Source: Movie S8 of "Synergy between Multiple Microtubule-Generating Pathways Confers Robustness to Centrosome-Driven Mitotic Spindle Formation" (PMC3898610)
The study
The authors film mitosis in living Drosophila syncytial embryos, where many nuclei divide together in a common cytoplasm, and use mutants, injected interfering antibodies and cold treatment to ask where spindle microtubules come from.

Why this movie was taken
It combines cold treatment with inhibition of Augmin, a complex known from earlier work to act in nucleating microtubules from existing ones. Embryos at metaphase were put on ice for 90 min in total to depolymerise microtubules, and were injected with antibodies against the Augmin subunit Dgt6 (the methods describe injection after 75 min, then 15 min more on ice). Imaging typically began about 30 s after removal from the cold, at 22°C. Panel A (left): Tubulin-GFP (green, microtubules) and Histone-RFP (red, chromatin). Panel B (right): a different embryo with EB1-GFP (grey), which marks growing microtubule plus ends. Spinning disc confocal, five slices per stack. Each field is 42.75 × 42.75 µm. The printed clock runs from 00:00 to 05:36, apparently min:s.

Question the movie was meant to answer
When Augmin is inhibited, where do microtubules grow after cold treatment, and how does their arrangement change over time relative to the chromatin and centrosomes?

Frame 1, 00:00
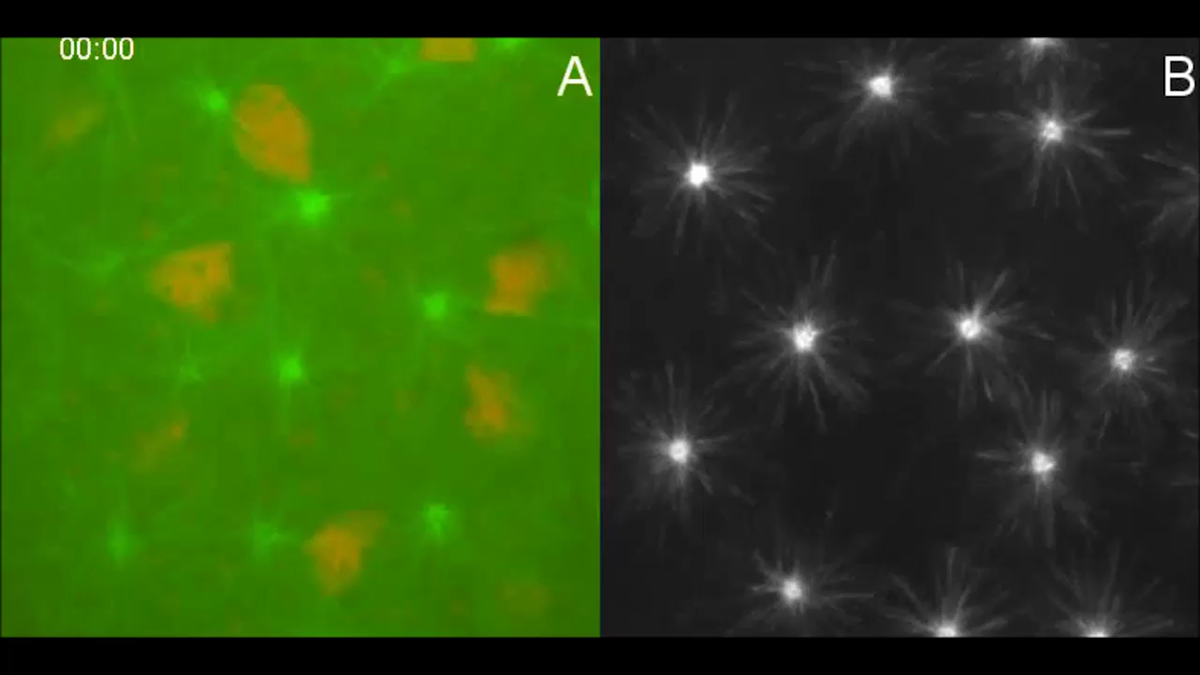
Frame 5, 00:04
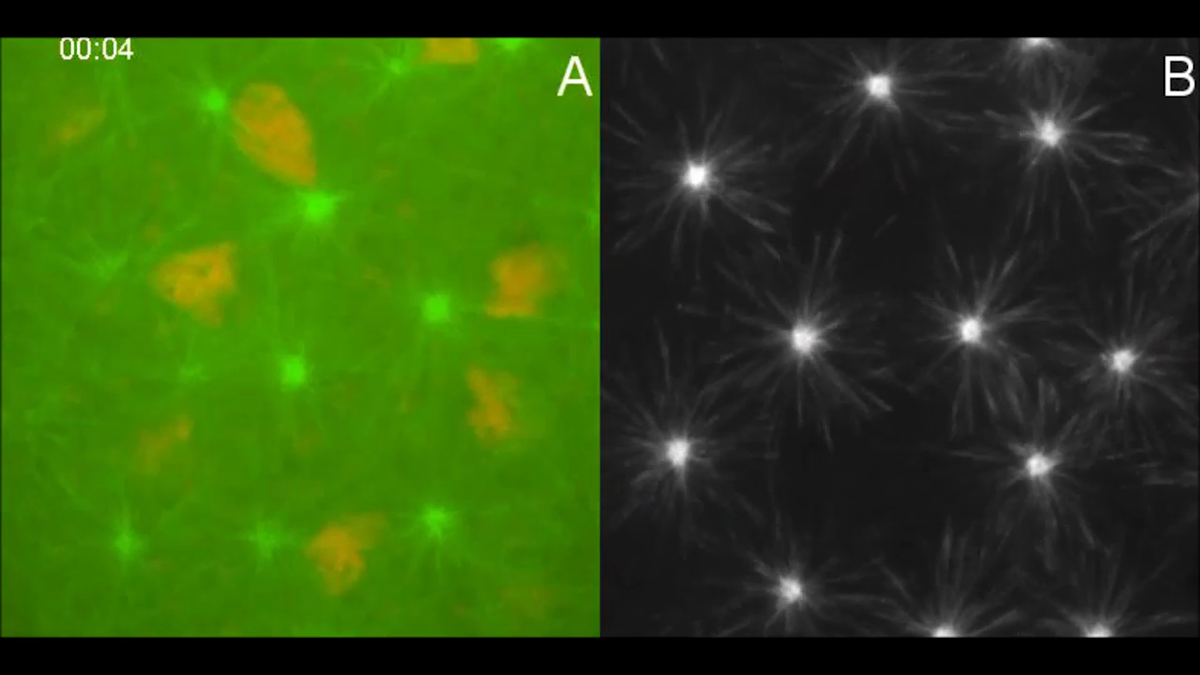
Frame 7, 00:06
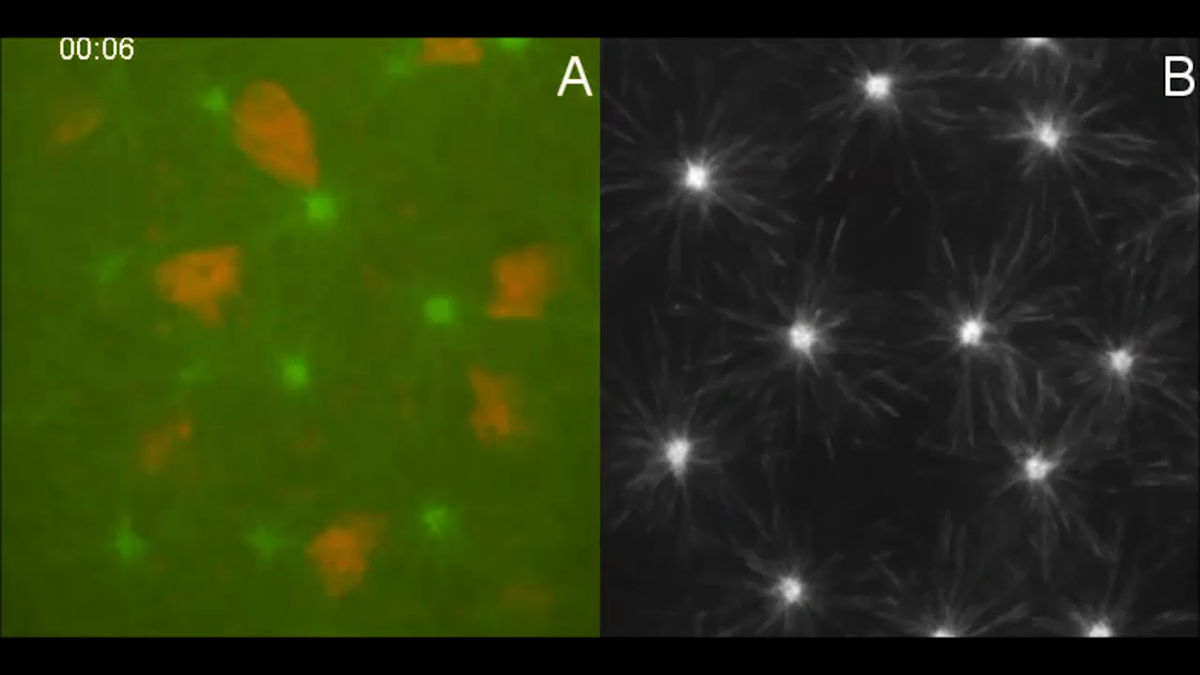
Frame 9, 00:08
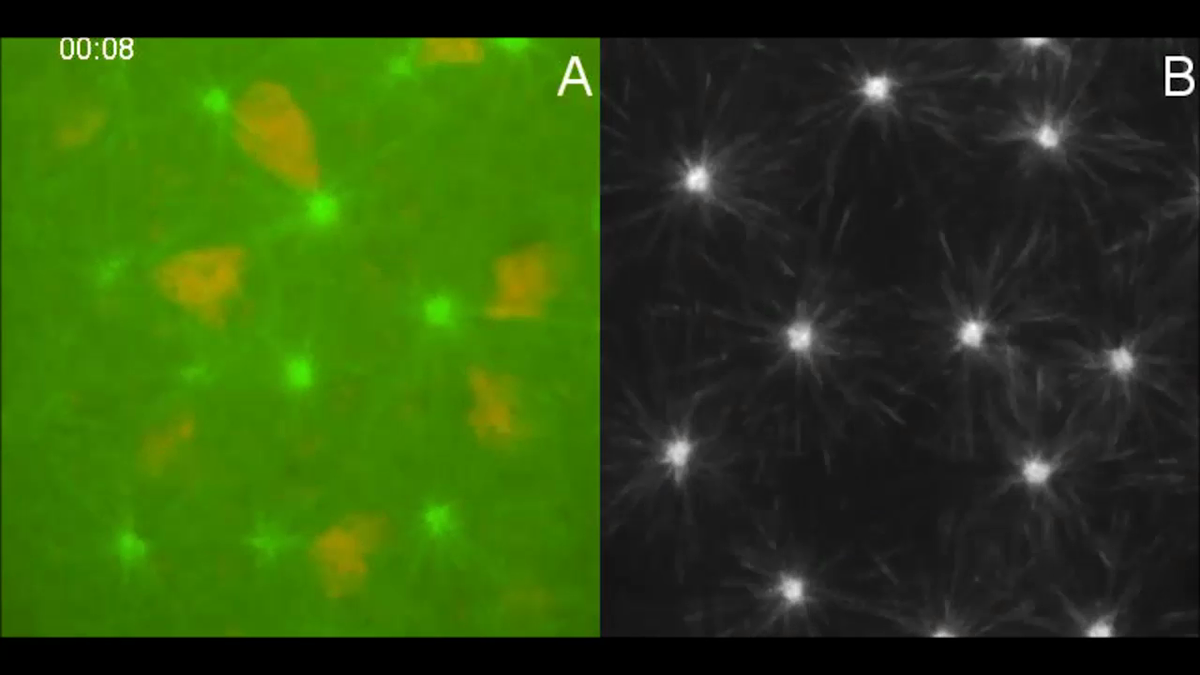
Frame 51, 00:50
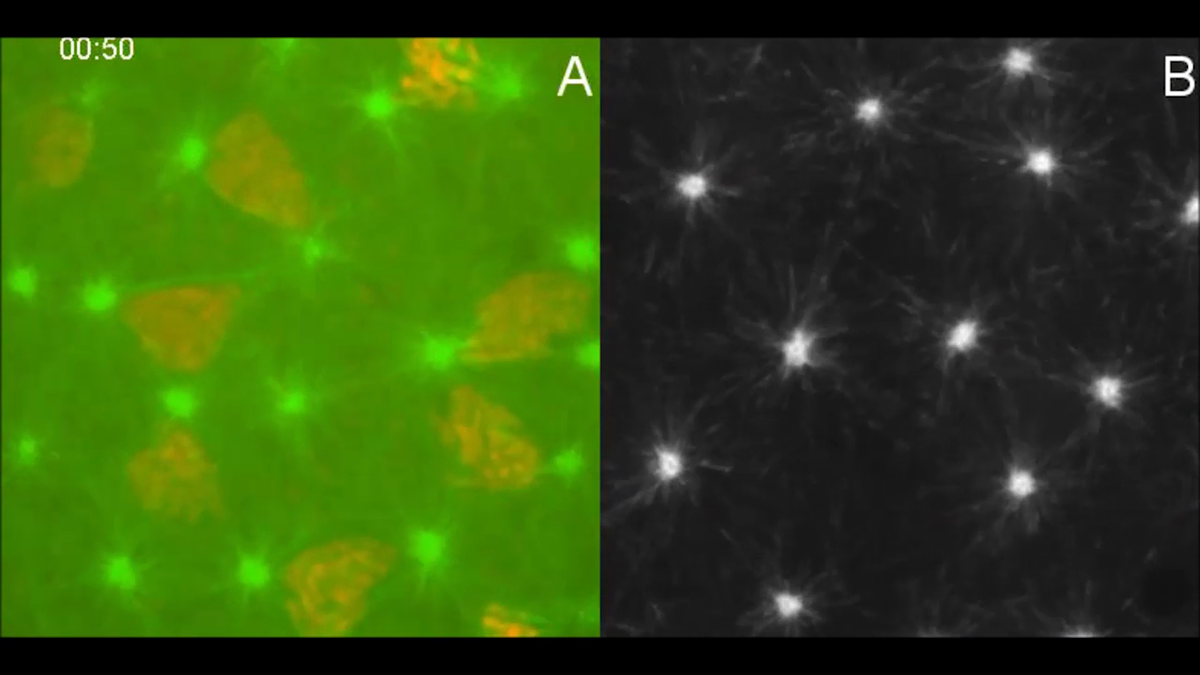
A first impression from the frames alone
About a minute passes between asters reaching the nuclear regions and dense growth into them. Seen: EB1 fronts are already roughly 8 µm from centrosomes by 00:04-00:08, and panel A chromatin lies only a few µm from its nearest centrosomes. Yet pole-to-chromatin Tubulin-GFP fans appear only from about 01:06-01:20, and later in other nuclei. EB1 between paired poles becomes strong only from about 01:32-01:46. Simple reach therefore cannot be the limiting step. Inference: a second step may have to switch on, such as kinetochore capture competence, recovery of Ran/TPX2-type stabilisation, residual Augmin, or opening of the spindle envelope (Drosophila mitosis is known to be semi-closed). Slow random search-and-capture is the simplest rival, and focus shifts blur the onset in panel A.

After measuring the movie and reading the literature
Microtubules fill nuclei as chromosomes become visible
In one chilled and rewarmed fly embryo with Augmin blocked, microtubule asters sat beside seven nuclei for about a minute, and each nucleus filled with microtubules around the time its smooth chromatin turned into visible threads; what holds the microtubules back is not known.

When these embryos are warmed, asters regrow at once, yet the nuclear areas stay nearly free of dense microtubules for about a minute. The first reader saw this correctly. EB1 signal reaches 6-8 um from centrosomes by 00:04, and in the tubulin embryo the nearest centrosome lies 1.1-4.7 um from the chromatin edge. Tubulin still rises inside the seven measurable nuclei only at 60-106 s. In the EB1 embryo, the nucleus flanked by three centrosomes fills last, after about 02:05.

The limits come first. No membrane marker exists, the chromatin link rests on seven nuclei of one embryo, and the available test of a sealed envelope went against it: soluble tubulin is not excluded during the wait (0.99-1.14), although a comparable measure finds exclusion before envelope breakdown in the uncooled movie (0.81-0.85).

What is seen is a change in the chromatin. It starts as a smooth, nucleus-shaped mass and becomes threaded nucleus by nucleus. Thread onset and tubulin onset rank together (rho 0.89). Threads come first in 7 of 7 by one tubulin measure, but in only 4 of 7 by the loosest. Distance to the nearest centrosome predicts nothing. Both events tend to run across the field, so a shared wave is possible, though the link survives allowing for position (partial 0.82). Blur can be excluded as the source of smoothness in four of six nuclei tested. In the cold-only control, chromosomes are threaded from the first frames and EB1 appears among them within 4-8 s.

Reach is therefore not limiting, and nuclear state is the likeliest pacemaker in this embryo. A leaky envelope that blocks microtubules is one cause: fibres skirt two waiting nuclei, the paper's Fig 5C shows D-HURP held in a nucleus-shaped body until 80 s, and syncytial nuclei are known to be semi-closed. Exposed chromatin that must recondense, and slow capture after Augmin loss, remain open.

Of five other cold conditions, one (d-hurp) clearly repeats the wait, three lack it, and the double-antibody embryo is unreadable. The injected anti-DSpd-2 embryo lacks it, so injection alone is an unlikely cause.

The paper shows the delay in Fig 5A, B and D, but the text read does not mention chromatin state. If test and control nuclei start in different states, the need for Augmin at chromatin is harder to read. Decisive test: histone plus a membrane or import marker through cooling and rewarming, comparing only nuclei that are condensed at rewarming.

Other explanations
1. Chromatin decondensed in the cold with no membrane; recondensation restores nucleation or capture (about 0.25). For: tubulin not excluded. Against: sharp outline, skirting fibres in 2 of 7, D-HURP pool. Cannot be separated here.
2. Slow search-and-capture with few microtubules, Augmin being lost (about 0.2). For: uncooled anti-Dgt6 spindles take 100-200 s and Rod streaming >60 s. Against: no distance effect; the nucleus between three centrosomes fills last. May add to the delay.
3. Focus (about 0.1). For: chromatin area grows and centrosomes sharpen in the first minute. Test: blurring late frames until texture matches early values needs about 4-5 pixels and makes edges clearly softer than observed in 4 of 6 nuclei (UL, R1, R2, TR); BT is marginal and LM is fully compatible with blur.
4. Common cause: a wave across the field (recovery or antibody) drives both events. For: fan time follows position, rho -0.79. Against: partial correlation 0.82. Not excluded at n=7.
5. Entering microtubules pull chromatin into threads. For: on the loosest fan measure fans lead in 2 of 7 and tie in 1. Against: the other 4, and 7 of 7 by +0.10. Not excluded.

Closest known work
PMC3898610 (source, opened) is nearest: same data, delay visible; differs in not linking it to chromatin state. 
PMC5004606 (opened in part): its introduction says syncytial fly nuclei are semi-closed and open regionally at the spindle poles; same barrier type, but its experiments are in male meiosis, without cold. 
PMC4659922 (opened in part): repeats that anti-Dgt6, d-HURP loss and dominant-negative Ran abolish chromatin nucleation after cold; no nuclear-state caveat in the passages returned. 
Seen only in search, not opened: PMC9323100 (microtubule regrowth genetics in Drosophila cells), PMC10216430 (leaky persistent envelope in Dictyostelium).
Left as new: in one cold anti-Dgt6 embryo, unthreaded chromatin at rewarming and its rank link to microtubule entry (7 nuclei).

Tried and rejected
First-crossing fan onset gave rho 0.14 and -0.35, because UL and LM start with high tubulin background; I switched to last-crossing times after seeing this, so the correlation is exploratory. Texture thresholds 0.09-0.11 give rho 0.74-0.94. LL is usable only from about 16 to 100 s; BT and TR touch the frame edge; fibre standard deviation in BT is contaminated. The blur test fails to exclude focus for LM and is marginal for BT. EB1 spread inside the waiting triangle was only a little below controls (2.65 vs 3.57 in frames 31-45) and equal or above later, so comet exclusion in panel B is weak evidence. Aster shortening could not be measured cleanly, nor profiles beyond 8 um. S6 chromatin is at a different magnification and was not used for texture.

